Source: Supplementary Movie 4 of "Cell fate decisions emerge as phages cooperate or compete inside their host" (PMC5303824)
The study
The authors infect E. coli with two differently coloured lambda reporter phages and follow single cells by time-lapse fluorescence, asking how phages sharing a cell choose between lysis and lysogeny.

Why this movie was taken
It shows three example cells (rows a-c) with every reporter displayed separately. Columns: overlay (phase contrast plus fluorescence), green lytic, blue lytic, yellow lyso, red lyso. Lytic reporters are fusions to the capsid protein gpD: mNeongreen (green phage), mTurquoise2 (blue phage). Lysogenic reporters are expressed with cI: mKO2 (yellow, blue phage), mKate2 (red, green phage). Some crosstalk occurs from green into yellow and yellow into red. The host is presumably wild-type MG1655 infected with a 1:1 phage mixture, on an M9-maltose agarose pad at 30 °C. Images were normally taken every 5 min; the printed clock runs from 2 to 212 min, so the frame spacing is unsure. Scale bar probably 2 µm (stated for the related figure).

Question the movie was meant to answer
Which reporters appear in each cell, when and where, and what becomes of the cell?

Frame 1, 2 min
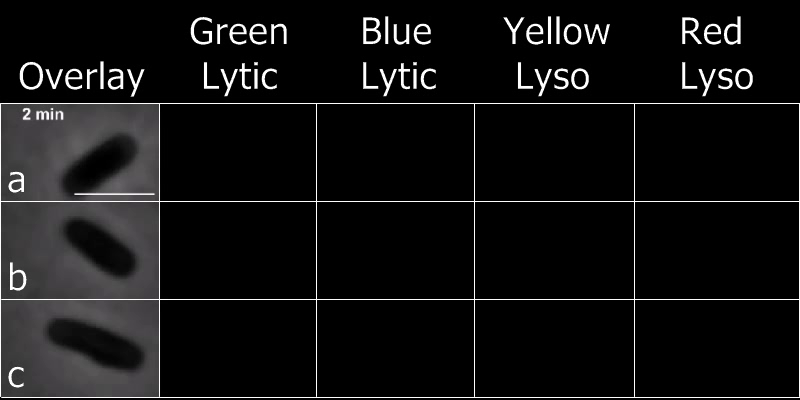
Three E. coli cells, each exposed to a mixture of two marked lambda phages, are at the start of the infection, before either developmental programme has made detectable protein. Lambda normally binds the outer-membrane porin LamB and injects its genome, which circularises and is transcribed by host RNA polymerase. CII then promotes cI expression: enough CI represses the lytic promoters and the genome integrates as a prophage, whereas if Q-driven late transcription wins, the cell makes capsids, packages DNA and lyses.

Each phage reports both outcomes. One makes gpD-mNeongreen when lytic and mKate2 with cI; the other makes gpD-mTurquoise2 and mKO2. Where both kinds enter one cell, the experiment can therefore ask whether genomes sharing a cytoplasm, and its diffusible regulators, decide together or separately.

At 2 min all four reporters are dark in every cell, as expected if late genes and cI are not yet strongly expressed and the fluorophores have not matured. The rods are intact and dense in phase contrast, so none has lysed. Cell c is longest and slightly indented along one side, possibly an early division site. No adsorbed particles are displayed and injected genomes carry no visible label here, so the darkness cannot show how many phages entered, or whether each cell received both kinds.

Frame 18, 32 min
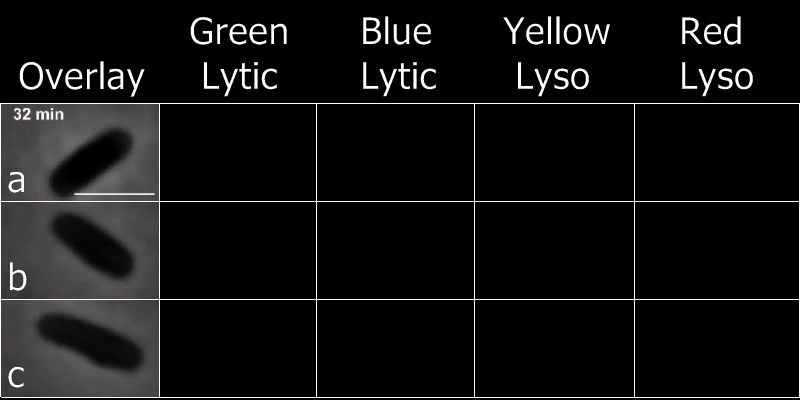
All three infected cells are still growing as intact rods, and neither phage has committed to a detectable programme. By 32 min each cell has lengthened by roughly a tenth, without dividing or losing phase density, so their envelopes and biosynthesis still work. That fits lambda's known biology: unlike T4, it does not rapidly destroy the host chromosome, and it depends on host polymerase, ribosomes and metabolism. The growth is slow, perhaps because of the maltose medium at 30 °C, recent handling or the infection itself; without an uninfected neighbour these cannot be separated.

All four reporters remain dark. In other work, this early phase includes N-dependent antitermination, genome replication by O and P, and CII build-up, while Q must accumulate before the late promoter makes gpD. These steps are probably under way but carry no label here. Folding and chromophore maturation add further delay, so darkness does not mean the decision is still open. The side indentation in cell c has not become a division.

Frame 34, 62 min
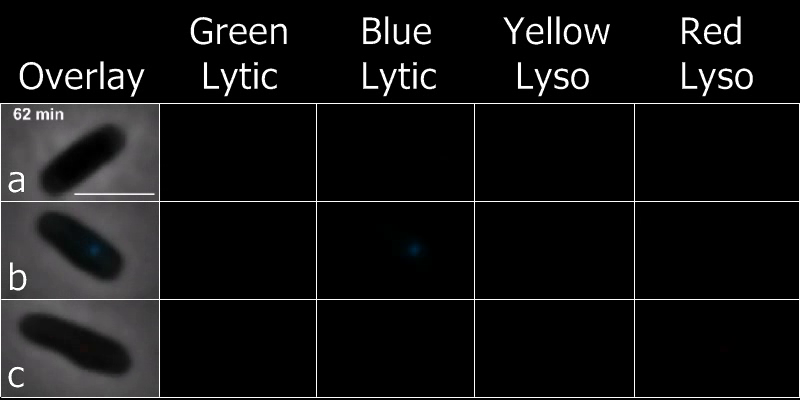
Cell b has begun late gene expression from the mTurquoise2-marked phage, the first visible lytic step in any of the three cells. gpD-mTurquoise2 is barely detectable at about 47 min, then brightens steadily to 62 min, mostly as one spot partway between midcell and one pole, with only a weak haze around it. Q antitermination has presumably let host polymerase read through into the head genes of this phage. Free gpD should diffuse through a cell this small within seconds, so a persistent spot suggests the protein is held in place. In other work, gpD binds heads as they expand during DNA packaging, so capsids clustered near a local pool of replicated phage DNA are a likely explanation; fusion-protein aggregation is another.

gpD-mNeongreen is undetectable in cell b, so its partner phage may be absent, fewer or later. Cells a and c show no convincing reporter; faint specks of mKate2 signal in c do not persist in one place. All three rods remain intact and lengthen slightly.

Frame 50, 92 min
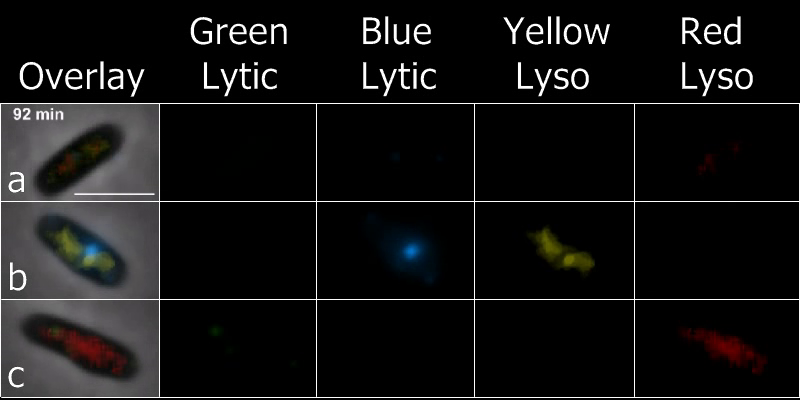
Cell b is now running parts of both programmes, and both readouts come from the same marked phage. gpD-mTurquoise2 keeps accumulating at its persistent spot and as a growing haze through the cytoplasm, as if gpD synthesis outpaces binding to capsids; the first faint foci show near both poles by 92 min. mKO2 first shows at about 82 min and is strong by 87, so cI-linked transcription has joined late transcription. Different genome copies may be behaving differently, or CI may have come too late to silence Q-driven expression already under way; the reporters cannot distinguish these.

Cell c takes the other order: mKate2 builds from about 72 min, so the earlier faint specks may have been its onset. mKO2 stays dark, so crosstalk from it is not the source. Faint gpD-mNeongreen spots at 92 min are only a tentative lytic sign.

Cell a shows weak mKate2 from 87 min. In its overlay, though not yet in its separate panel, faint mKO2-like signal lies between the mKate2 patches, so the other phage's cI-linked expression may have begun too. A recurring mTurquoise2 speck lies just outside this cell's edge and is more likely an adsorbed particle than new gpD; a second, inside the cell at 92 min, is barely detectable.

The patchiness of the lysogenic signals probably reflects display thresholding rather than localisation. All three cells remain intact, so neither reporter yet reveals their fate.

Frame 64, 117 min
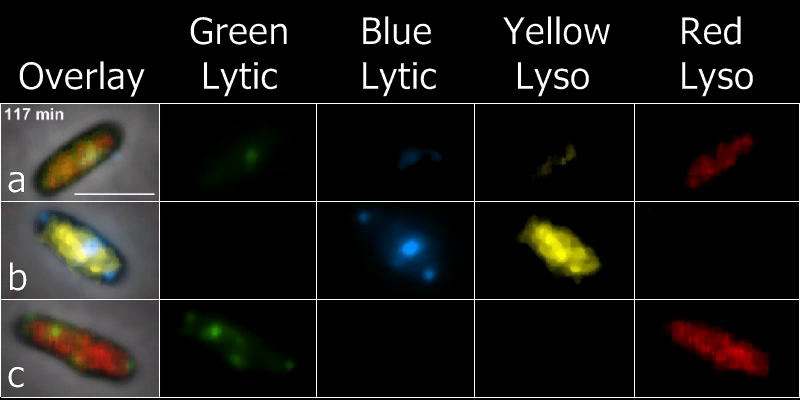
Both marked phages now appear active in cell a, while cells b and c each express both programmes from one marked phage. In cell a, mKate2 strengthens and a gpD-mNeongreen spot, hinted at 97 min, is clear by 102. From 107 to 112 min gpD-mTurquoise2 gathers well inside the cell next to that spot, so the second phage's late genes are on too; only a small satellite lies outside the cell edge. mKO2 passes its panel's threshold at 107 min. Its first spot overlies gpD-mNeongreen, so crosstalk may contribute, but a second patch from 112 min lies where mNeongreen is weak, which favours real cI-linked expression.

Cell c's lytic sign is now confirmed: gpD-mNeongreen brightens at persistent spots, including near both poles, while mKate2 also rises. Cell b's polar gpD-mTurquoise2 foci grow beside its main one as mKO2 keeps climbing. Large capsid assemblies excluded from the nucleoid would probably gather at poles, but so would aggregates.

Rising cI reporters have thus not stopped gpD accumulating, perhaps through CI arriving late, unequal genome copies or fluorophore maturation. All three cells remain intact, so lysis has not begun.

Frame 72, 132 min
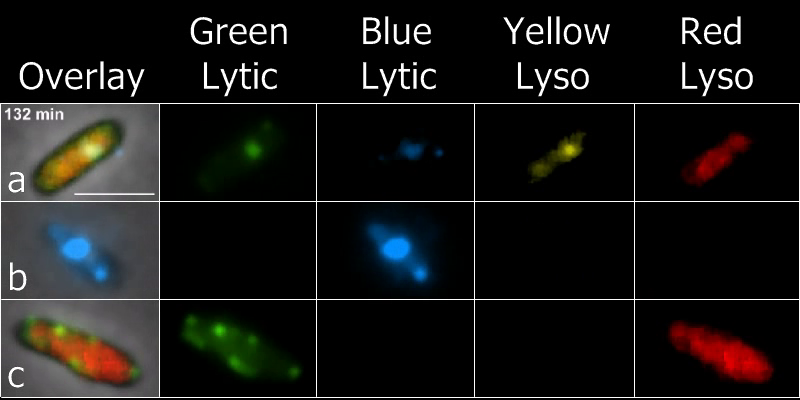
Cell b has lysed, so the mTurquoise2-marked phage completed a lytic programme despite strong cI-linked expression. Between 117 and 122 min the cell loses its dense phase outline and all its mKO2, as expected if the envelope opened and soluble protein escaped; bleaching or repression could not clear mKO2 so abruptly. In other work, lambda holin opens the inner membrane, endolysin cuts the peptidoglycan and spanins disrupt the outer membrane. The gpD-mTurquoise2 foci stay behind, somewhat rearranged, supporting assembled or aggregated gpD rather than free protein. The remnant's total mTurquoise2 signal then rises by about 40% from 122 to 132 min. A burst cell should make no new protein, so slow chromophore maturation of gpD already held in the foci is the likeliest cause.

Cell c gains gpD-mNeongreen foci near its periphery while mKate2 stays strong. In cell a, mKO2 rises, brightest where the gpD-mNeongreen spot sits, so some local crosstalk is possible; the internal gpD-mTurquoise2 focus nearly doubles at the same site, so both phages remain lytically active. Both cells remain intact.

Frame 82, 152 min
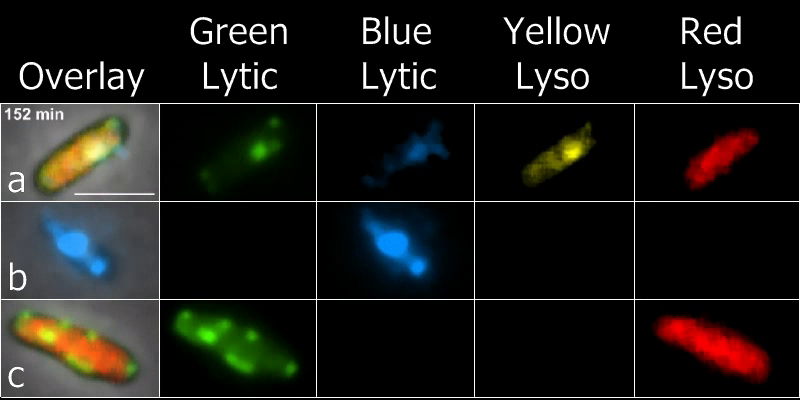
Cells a and c keep making lytic and cI-linked products together, still without lysing. In cell c, gpD-mNeongreen foci brighten and some lengthen along the cell edge, holding their places as mKate2 climbs throughout the cell, most clearly by 152 min. That fits growing gpD assemblies pushed outward by the nucleoid, though aggregation remains possible. In cell a, gpD-mNeongreen adds a clearer focus near one pole, while weak mTurquoise2 extends along the cell from about 142 min. mKO2 now fills much of the cell, well beyond the main mNeongreen focus, strengthening the case for real cI-linked expression from both phages.

Intactness is not yet evidence of lysogeny. Cell b lysed about 70 to 75 min after its first gpD signal, and cells a and c are only 50 to 60 min past theirs. Lysis genes share the late transcript with gpD, so holin is probably accumulating in both.

Cell b's remnant keeps its shape but its gpD-mTurquoise2 brightens by more than a third again. Synthesis must have ended with lysis, so mTurquoise2 probably goes on maturing in gpD that was already assembled. Its signal in living cells therefore lags behind gpD production by tens of minutes.

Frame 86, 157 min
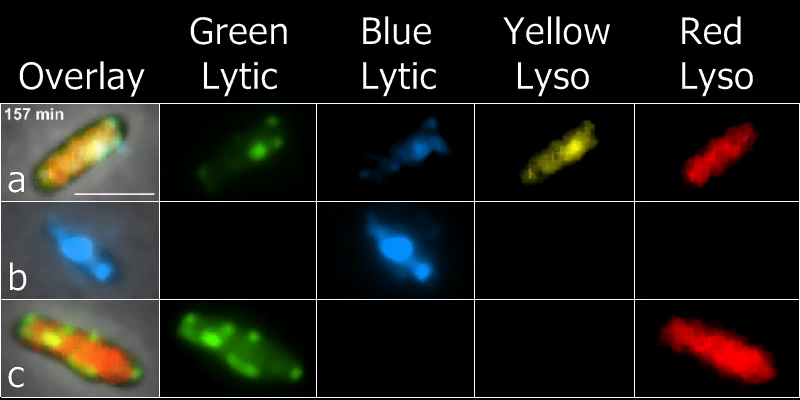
Cells a and c remain in the mixed state, with no lysis and no sign that either programme is shutting the other down. In cell a, gpD-mTurquoise2 becomes about a third brighter and more continuous along the cell, and mKO2 fills out toward both ends while the mNeongreen foci barely change. The second phage's products therefore probably continue to accumulate, although mTurquoise2 maturation could contribute as much as new synthesis.

In cell c, the gpD-mNeongreen foci keep their places, which again argues for large or confined assemblies rather than free protein. mKate2 looks somewhat weaker toward the pole richest in gpD foci; bulky assemblies might exclude some soluble protein there, but a small focus change could do the same. Both cells stay phase-dense, so their envelopes still hold. Cell c is now about 65 min past its first tentative gpD signal, close to the delay at which cell b lysed. Cell b's remnant holds its shape and brightens only slightly, about 5% in five minutes.

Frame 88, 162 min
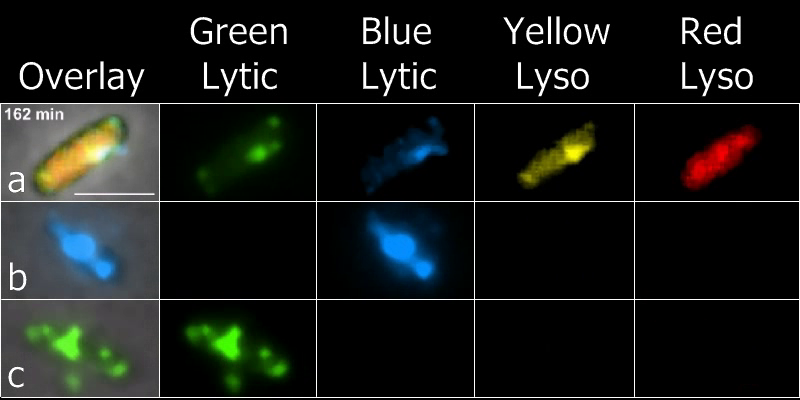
Cell c has lysed, so the mNeongreen-marked phage, like cell b's phage, completed a lytic programme despite strong cI-linked expression. Between 157 and 162 min the dense phase outline vanishes along with all the mKate2 and the diffuse gpD-mNeongreen haze, as expected if the envelope burst and soluble protein escaped. The gpD foci survive but rearrange: a large mass now sits near the former midcell, and one focus lies beyond the side of the old cell outline. A side breach probably carried it out, although in other work most lambda-infected cells burst at a pole (PMC10865782). The foci therefore seem to be bulky assemblies that the intact cell had confined, although aggregates would behave similarly.

Lysis came about 65 to 70 min after cell c's first tentative gpD signal, close to cell b's delay. In other work, holin accumulates harmlessly and then triggers abruptly, which fits the lack of visible warning at 157 min.

Cell a remains intact with both phages' products present, about 60 min past its first gpD focus. Cell b's remnant keeps its form and brightens a further few percent.

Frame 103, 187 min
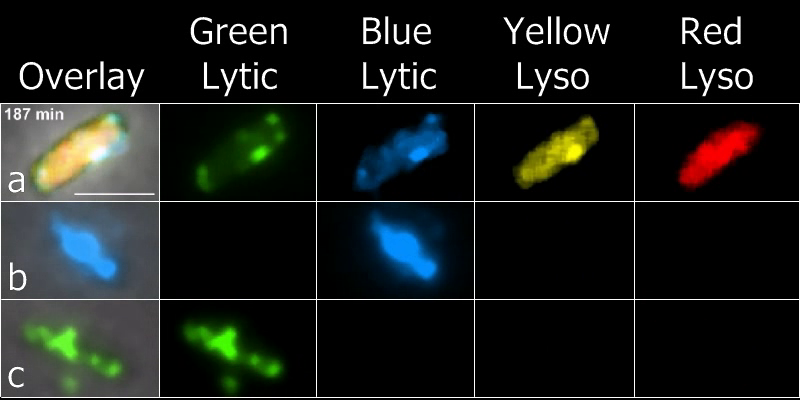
Cell a keeps accumulating products of both phages without lysing. By 187 min it is about 85 min past its first gpD-mNeongreen focus, already longer than the 65 to 75 min seen in cells b and c. Its displayed gpD-mNeongreen is still only a little over half of what cell c held just before lysis, but its total gpD-mTurquoise2 already exceeds cell b's at lysis. Scarce gpD alone therefore does not explain the delay. Holin, which this movie does not report, may have built up more slowly under partial restraint by CI from two phages, or the trigger may simply vary between cells. Lysogeny is still not shown.

gpD-mTurquoise2 more than doubles along the cell over these 25 min, and its main focus becomes more distinct where the main gpD-mNeongreen focus sits. The two phages may therefore share an assembly site, or even build mixed capsids from a common gpD pool; co-aggregation is also possible. mNeongreen also strengthens at the opposite pole. mKO2 broadens through the cell, although its brightest spot matches mNeongreen and may include crosstalk, while mKate2 stays strong.

Cell b's gpD-mTurquoise2 remnant brightens by another fifth, whereas cell c's gpD-mNeongreen remnant stays nearly constant. That contrast fits slow mTurquoise2 and fast mNeongreen maturation, so part of cell a's mTurquoise2 rise may be delayed display of older gpD.

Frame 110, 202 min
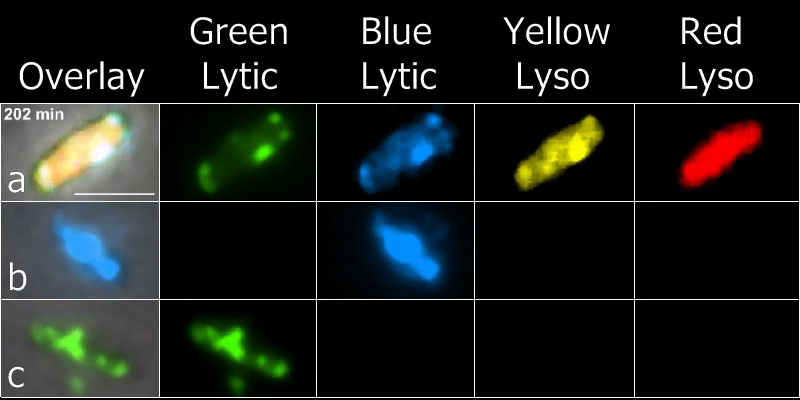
Cell a still holds both phages' lytic and cI-linked products inside an intact envelope, now about 100 min past its first gpD-mNeongreen focus. gpD-mTurquoise2 gathers into clearer foci near both poles as well as at its main site, and these largely match the gpD-mNeongreen foci. Bleed-through is unlikely, since cell c's bright mNeongreen leaves the mTurquoise2 channel dark. This strengthens the case that the two phages' gpD shares assembly sites, although mixed capsids, neighbouring capsids and co-aggregates would look alike at this resolution.

All four reporters rise between 187 and 202 min: gpD-mNeongreen and mKate2 by nearly a fifth, mTurquoise2 and mKO2 by about a third. Both phages' late products are thus still increasing, with no sign that CI has shut off either one, although maturation, especially of mTurquoise2, can account for part of the rise. The brightest mKO2 spots overlie gpD-mNeongreen, so crosstalk probably contributes there. Holin may simply remain below its trigger level; neither lysis nor lysogeny is established.

Cell b's remnant brightens more slowly than before, as if few immature fluorophores remain, and cell c's remnant is essentially unchanged.

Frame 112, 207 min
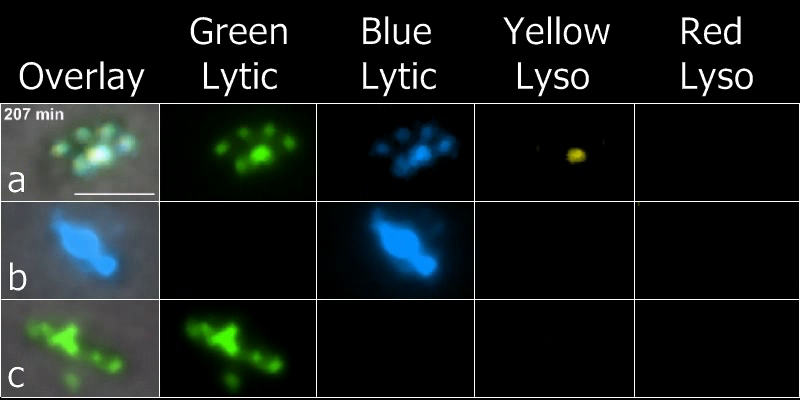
Cell a has lysed, so the lytic pathway prevailed although both phages were expressing cI-linked reporters. Between 202 and 207 min the rod outline collapses, and all the mKate2, most mKO2 and the diffuse gpD-mTurquoise2 disappear, as expected when soluble protein escapes. gpD-mTurquoise2 loses about half its displayed total but gpD-mNeongreen only about 15%, as if more of the mTurquoise2-tagged gpD was still unassembled. Lysis came about 100 to 105 min after the first clear gpD focus, versus 65 to 75 min in cells b and c. CI from two phages may have slowed holin build-up without preventing its trigger. Weaker late transcription alone would also suffice: in induced lysogens, a weakened late promoter delayed mean lysis from 65 to 111 min and widened the spread between cells (PMC3166277).

The surviving gpD scatters into about six foci, all carrying both mNeongreen and mTurquoise2 after being rearranged. This favours physically associated products of the two phages, through mixed capsids, clustered capsids or co-aggregates.

The leftover mKO2-channel spot sits on the brightest mNeongreen focus, so it is probably crosstalk, though cell c's equally bright foci gave none, so trapped mKO2 remains possible. The vanished diffuse signal supports real, soluble mKO2.

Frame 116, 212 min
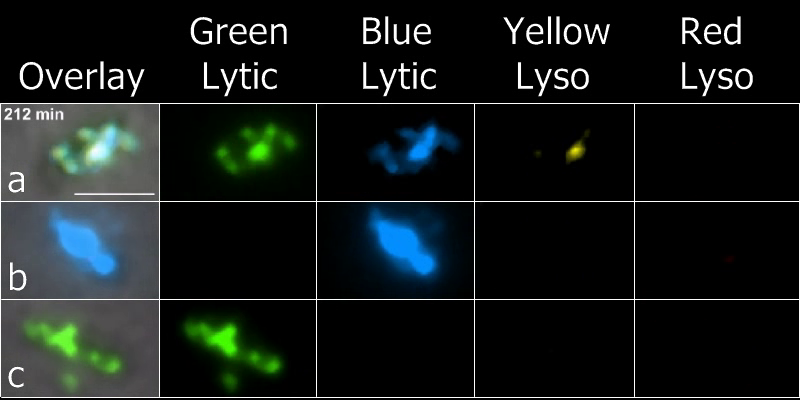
Cell a's remains settle over the last five minutes: its gpD assemblies shift and partly join but do not disperse. The mTurquoise2 foci merge into a more continuous strand while brightening by about a fifth, against only a few percent for mNeongreen, so maturation after death probably helps fill in the strand. One peripheral focus moves outward in both the mNeongreen and mTurquoise2 channels. That shared movement strengthens the case for physical association, perhaps through capsids, DNA or membrane debris, although mixed capsids and co-aggregates remain indistinguishable. The leftover mKO2-channel signal narrows and extends toward a neighbouring mNeongreen focus, again fitting crosstalk, though trapped mKO2 is possible. mKate2 stays absent.

The remnants of cells b and c are essentially unchanged, so all three cells end lysed. Cell a had expressed both programmes from both phages, whereas b and c had each shown them from one. cI-linked expression therefore did not guarantee lysogeny: it probably rose too late, or on too few genomes, to stop enough holin accumulating. In other work, lambda DNA can even integrate into the host chromosome in cells that go on to lyse, called lyso-lysis (PMC5300877); integration is not reported here. Infectious progeny are not tested either.

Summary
Lambda genomes sharing an E. coli cell use host machinery to pursue either lysis, through Q-driven late genes, or lysogeny, through CI repression. Here all three cells expressed both kinds of reporter and then lysed. The rods grew slowly without dividing and stayed dark past 32 min. Cell b made gpD-mTurquoise2 from about 47 min and mKO2 from about 82 min, then lysed between 117 and 122 min. Cell c made mKate2 from about 72 min and gpD-mNeongreen from about 92 min, and lysed between 157 and 162 min. Cell a showed mKate2 by 87 min, then gpD from both phages and mKO2 between about 102 and 112 min, and lysed between 202 and 207 min. Lysis abruptly removed the phase-dense cell and nearly all cI-reporter signal, whereas gpD foci remained, as expected if soluble protein escaped but capsids or aggregates did not. Cell b's gpD-mTurquoise2 remnant then nearly tripled in displayed signal over 90 min, while cell c's gpD-mNeongreen remnant did not brighten, so mTurquoise2 probably matures slowly and its signal lags gpD synthesis. CI probably rose too late, or acted on too few genomes, to prevent holin from triggering.

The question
The movie answers this clearly for reporter order and fate, and partly for reporter identity and location. Cell b expresses both programmes from the mTurquoise2/mKO2 phage, and cell c from the mNeongreen/mKate2 phage (92 and 152 min). Cell a shows all four reporters (152 and 187 min). gpD forms internal and polar or peripheral foci plus haze; the cI reporters spread through the cytoplasm. All three cells end lysed (132, 162 and 207 min). Cell a's mKO2 is least secure: its brightest spot overlies mNeongreen and outlasts lysis, suggesting crosstalk, although its diffuse part disappears. Dark channels cannot exclude an unexpressed second phage.

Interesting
1. A cI reporter appeared before clear gpD in cells a and c, yet both lysed. Late genes may escape CI on some genome copies; in other work, separate lambda DNAs build separate compartments in one cell (PMC7393140). The order is fairly certain for gpD-mNeongreen, whose lack of brightening after lysis suggests quick maturation, but less so for the slower gpD-mTurquoise2. Its cause is not known. Labelling individual phage DNAs and imaging their transcripts would test this.

2. In cell a, the two phages' gpD largely coincided from about 112 min and stayed together in all six foci after lysis rearranged them. This could mean mixed capsids, clustered capsids or co-aggregates. Association is likely, mixed capsids speculative. Two-colour imaging of single purified virions, with electron microscopy of lysates, would distinguish them.

3. Cell a lysed about 100 to 105 min after its first clear gpD focus, against 65 to 75 min in cells b and c, although its gpD-mTurquoise2 signal had passed cell b's lysis level by 187 min. CI from two phages may slow holin build-up, but weaker late transcription, which delays lysis and widens its spread in induced lysogens (PMC3166277), or chance would suffice. Confidence is low with three cells. Measuring many cells, with holin levels and cI-mutant phages, would test it.

